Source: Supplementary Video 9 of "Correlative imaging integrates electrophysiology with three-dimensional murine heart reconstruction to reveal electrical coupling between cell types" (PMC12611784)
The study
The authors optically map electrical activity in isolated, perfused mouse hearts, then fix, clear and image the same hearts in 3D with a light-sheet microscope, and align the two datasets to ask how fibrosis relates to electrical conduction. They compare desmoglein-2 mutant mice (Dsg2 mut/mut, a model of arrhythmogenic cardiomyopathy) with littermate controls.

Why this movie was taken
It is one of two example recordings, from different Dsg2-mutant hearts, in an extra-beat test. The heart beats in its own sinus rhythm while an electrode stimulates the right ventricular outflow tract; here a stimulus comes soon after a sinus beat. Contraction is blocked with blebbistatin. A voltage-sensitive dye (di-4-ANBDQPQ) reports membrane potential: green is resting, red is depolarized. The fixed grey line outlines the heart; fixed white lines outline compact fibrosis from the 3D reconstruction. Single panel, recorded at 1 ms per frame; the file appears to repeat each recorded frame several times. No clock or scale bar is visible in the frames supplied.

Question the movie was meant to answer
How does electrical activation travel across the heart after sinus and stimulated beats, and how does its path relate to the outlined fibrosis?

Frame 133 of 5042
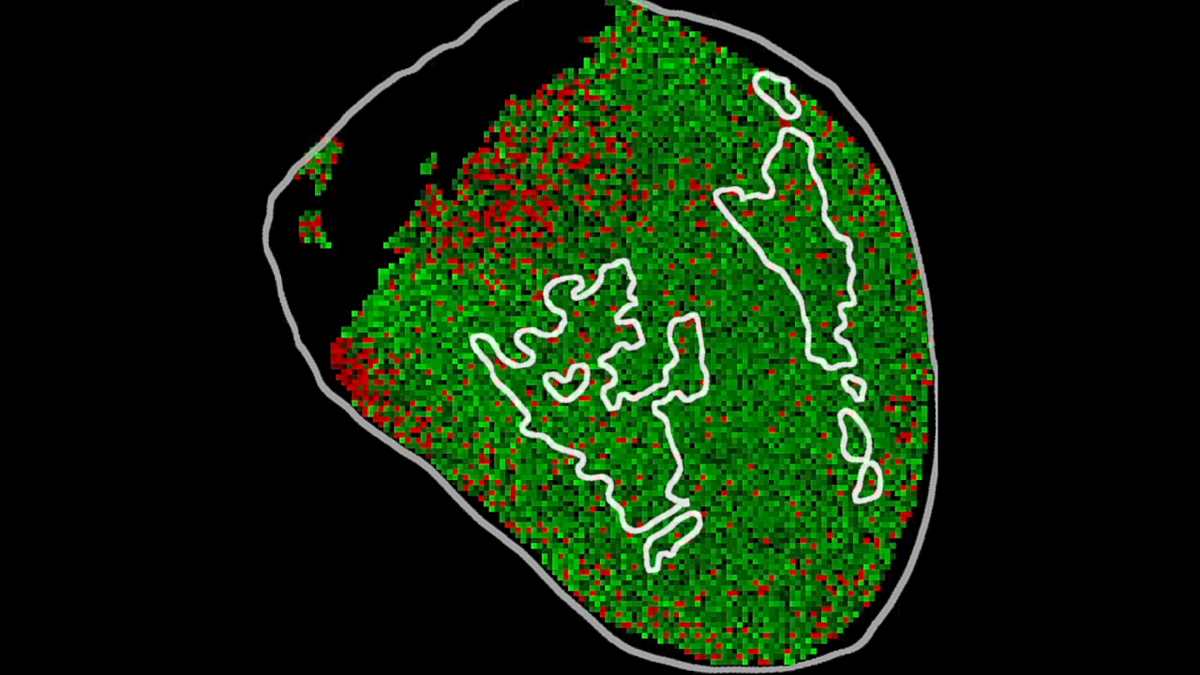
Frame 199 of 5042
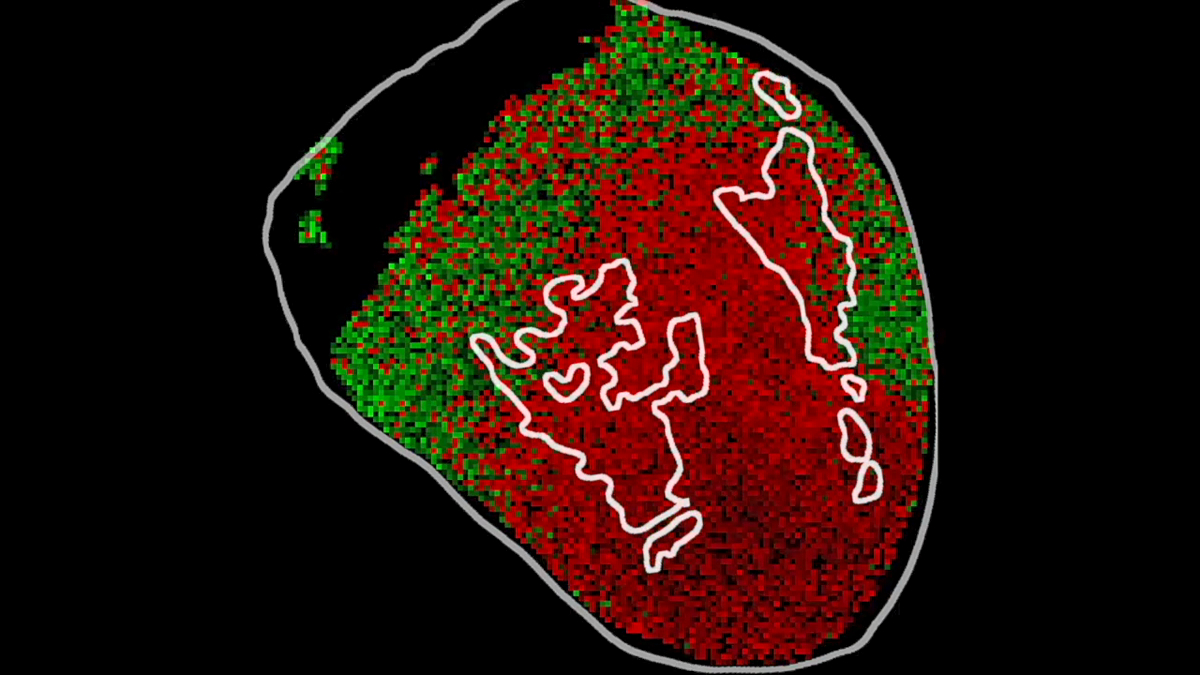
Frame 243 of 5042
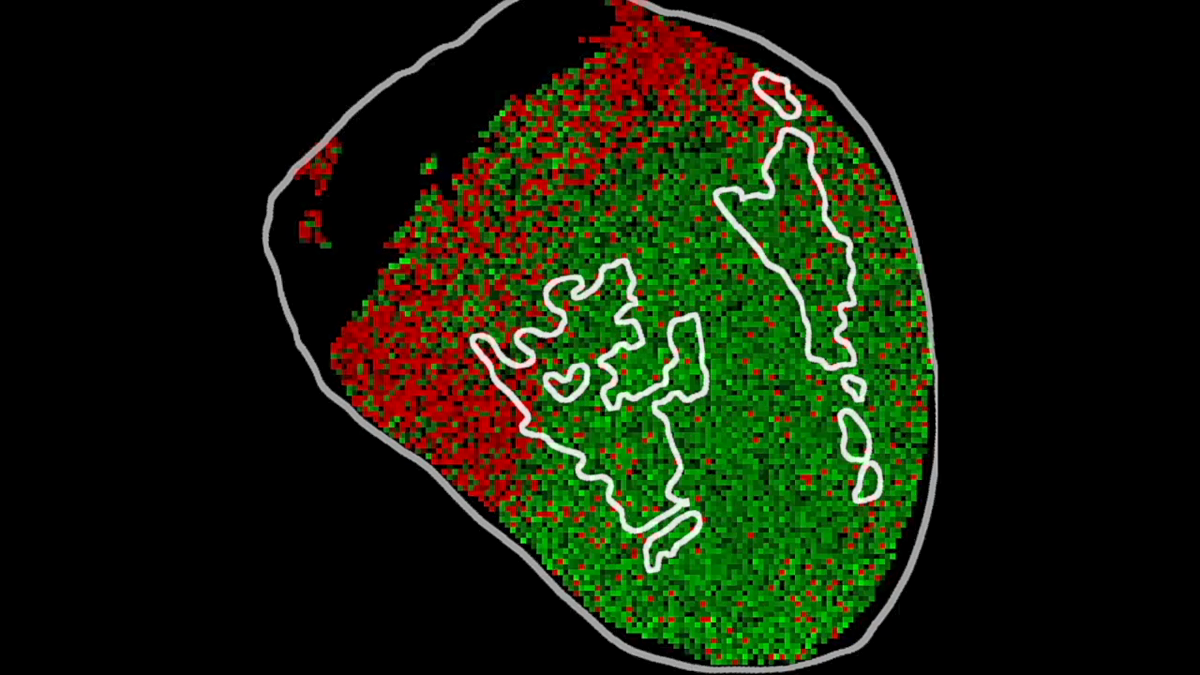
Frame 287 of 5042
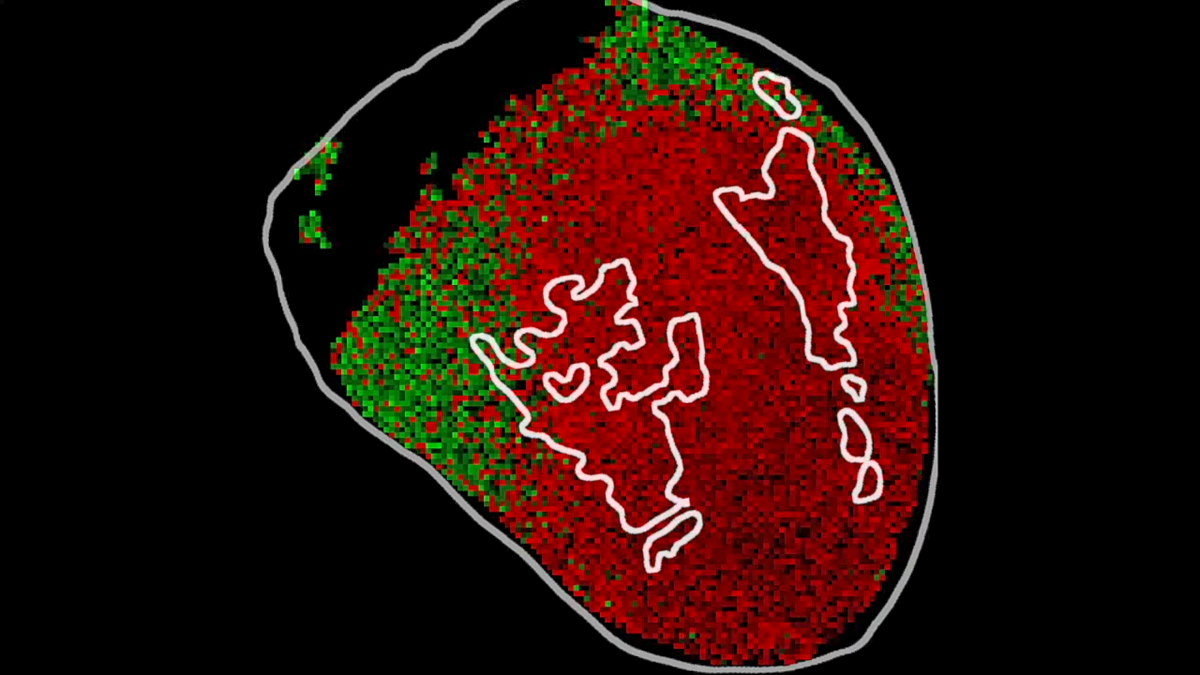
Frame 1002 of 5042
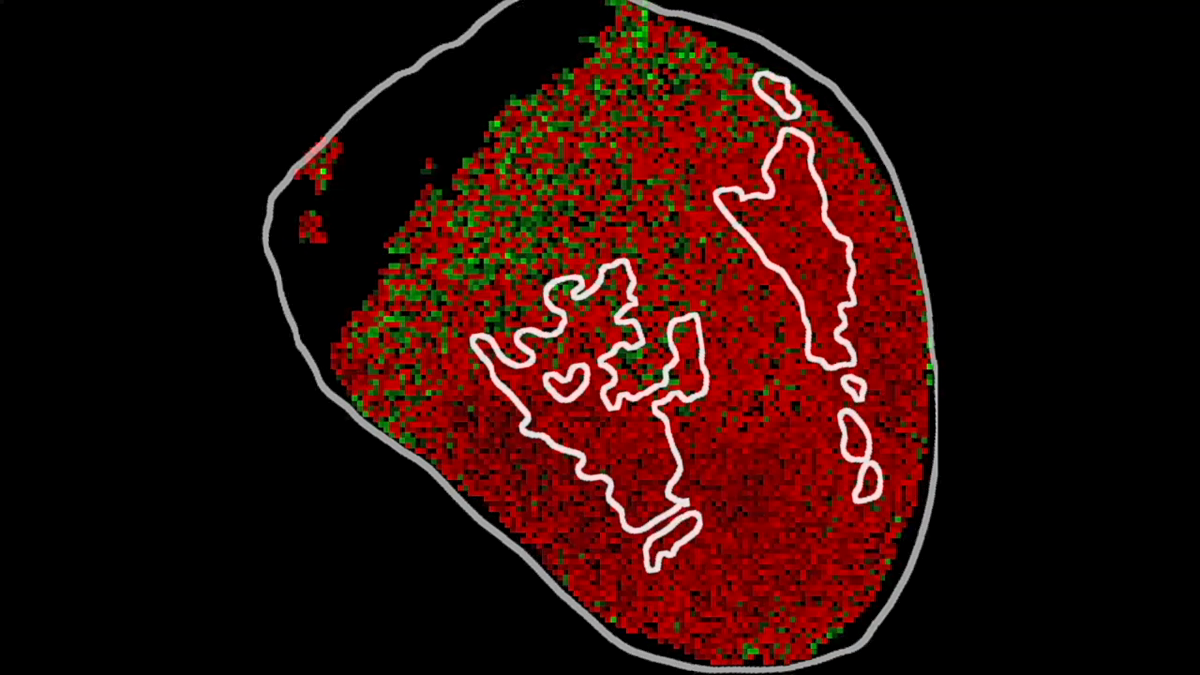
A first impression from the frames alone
The re-entrant circuit reverses direction early, with block moving from the basal limb to the flank limb. Seen, mainly in the continuous viewing recorded in the notes: the first two turns run flank to centre. From about 345-370 the flank front dies and the base conducts, so the order reverses and repeats. The contact sheets are too sparse to prove this alone. Inference: the same pair of limbs can support either direction, so dynamic recovery rather than a fixed one-way scar channel may choose the direction. Spontaneous reversal without an evident new stimulus would be unusual and informative.

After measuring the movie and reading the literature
Circulating heart wave switches direction without a visible trigger
In one recording of one scarred mouse heart, the wave driving a fast rhythm first turned anticlockwise on the visible surface, lost rotation for about one beat when one pathway failed, then turned clockwise for several beats, with no visible new stimulus.

In one episode from one Dsg2-mutant heart, the surface wave reversed direction once. It repeated in 0 of 1 other movies. What could not be tested comes first: there is no pacing log, no measured refractoriness and no view inside the wall, so the cause is not established.

The reversal is seen. Winding around the central fibrosis is anticlockwise at frames 154-307, absent at 316-424, then clockwise with gaps to about 1234, and this holds in three other filter bands. The anticlockwise run beats the most extreme noise run only narrowly, 18 against 15 kept frames, so the raw upstroke order matters: the left arc conducts one way in two passes and the other way in five of five later passes. The raw frames agree. The first anticlockwise pass is the stimulated wave itself, so there was one complete re-entrant turn before failure.

The sequence is a change of entrance. The second wave entered the left ventricle at the lower left. The third reached the lower-left region, firing 57 of 112 sites, and died moving inward, with 0 of 30 sites at its far side. The base then fired in 89 of 90 sites. One beat swept without clear rotation and the clockwise order followed. Both signs coexisted in the first beat, so a change of dominant loop describes this better than one ring running backwards.

Did recovery time choose the entrance? The evidence is mixed. At the line of block the third wave arrived sooner after the last activation than the second had, about 59-65 against 72-81 frames. But across the region the intervals overlap, and the base had blocked the first stimulated wave after about the same interval, 81 frames, at which it later conducted, 82. The outflow-to-base delay shortened to zero and changed sign, so the outflow did not stay upstream. I therefore put recovery timing at about 45%.

A hidden 3D route remains a serious rival, because the apex and base light nearly together. Pacing did continue at 1.7 times the sinus interval, but the next pulse is expected near 690-750, after the switch, and no extra outflow beat appears.

The paper shows fibrosis-related re-entry and, for the movie 8 heart, curved paths in Fig. 5a, but I found no mention of reversal. Two-way circuits and paired loops are known. What remains is one clear record of a switch: a new case of a known kind.

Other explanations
1. Surface view of a 3D, septal or Purkinje circuit with breakthroughs, about 28%. For: the apex lights from its rim at about the time of the base (frames 361, 451, 550, 649); base and outflow fire nearly together in later clockwise beats. Against: the left arc itself conducts in opposite directions before and after. It would leave the reversed surface sequence intact.
2. A captured new stimulus, about 5%. Pacing continued at 1.7 times the sinus interval; about 309 ms at 5.5 Hz, or 564 file frames in movie 8, puts the next pulse near 690-750, after the switch. Outflow intervals lengthen smoothly (74, 89, 98, 100, 107) without an extra beat. Untested: no log, and the frame rate is inferred.
3. Two focal waves colliding, about 2%. The transition beat has converging fronts at the left tip, but each sign persists on the ring.
4. Noise or filter artefact, under 1%: the raw upstroke order agrees.

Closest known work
Nearest opened: the source, PMC12611784 (passages and figures): same model, protocol and fibrosis-related re-entry, with block at short coupling; differs in not describing a mid-episode reversal.
PMC13090350 (passages): states one atrial flutter circuit can run in either direction on the same boundaries, and describes two coexisting loops; no spontaneous reversal in the passages read.
PMC12575307 (opened, keyword search without match; abstract): paired counter-rotating re-entry in VT.
PMC5681702 (passages): pacing-rate-dependent re-entry at a fibroblast clump in simulation.
PMC12681017 (opened, no keyword match): review of human scar-VT circuits.
Seen only as search openings: PMC11604714, PMC10986182, PMC7031392. From memory, untested: pleomorphic VT and figure-of-eight re-entry with functional block.
Left as new: one beat-by-beat surface record of a direction switch in a Dsg2-mutant mouse heart.

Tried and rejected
- Wide-window left-arc slopes mixed successive waves and gave wrong or inconsistent signs; redone with one wave per window. The windows were chosen after seeing the waves.
- The single lower-left gate gave intervals of 117, 78 and 59 frames; a 112-site sweep weakened that contrast, so it is no longer offered as decisive.
- Reading the falling outflow-to-base delay as clean recovery evidence: dropped after it reached zero and changed sign.
- Winding at 25 px radius and after about 1250 was patchy or mixed; no claim.
- Duplicate-frame timing was not possible with every 9th frame.
- Ten literature searches limited to open titles and abstracts: no direct match.

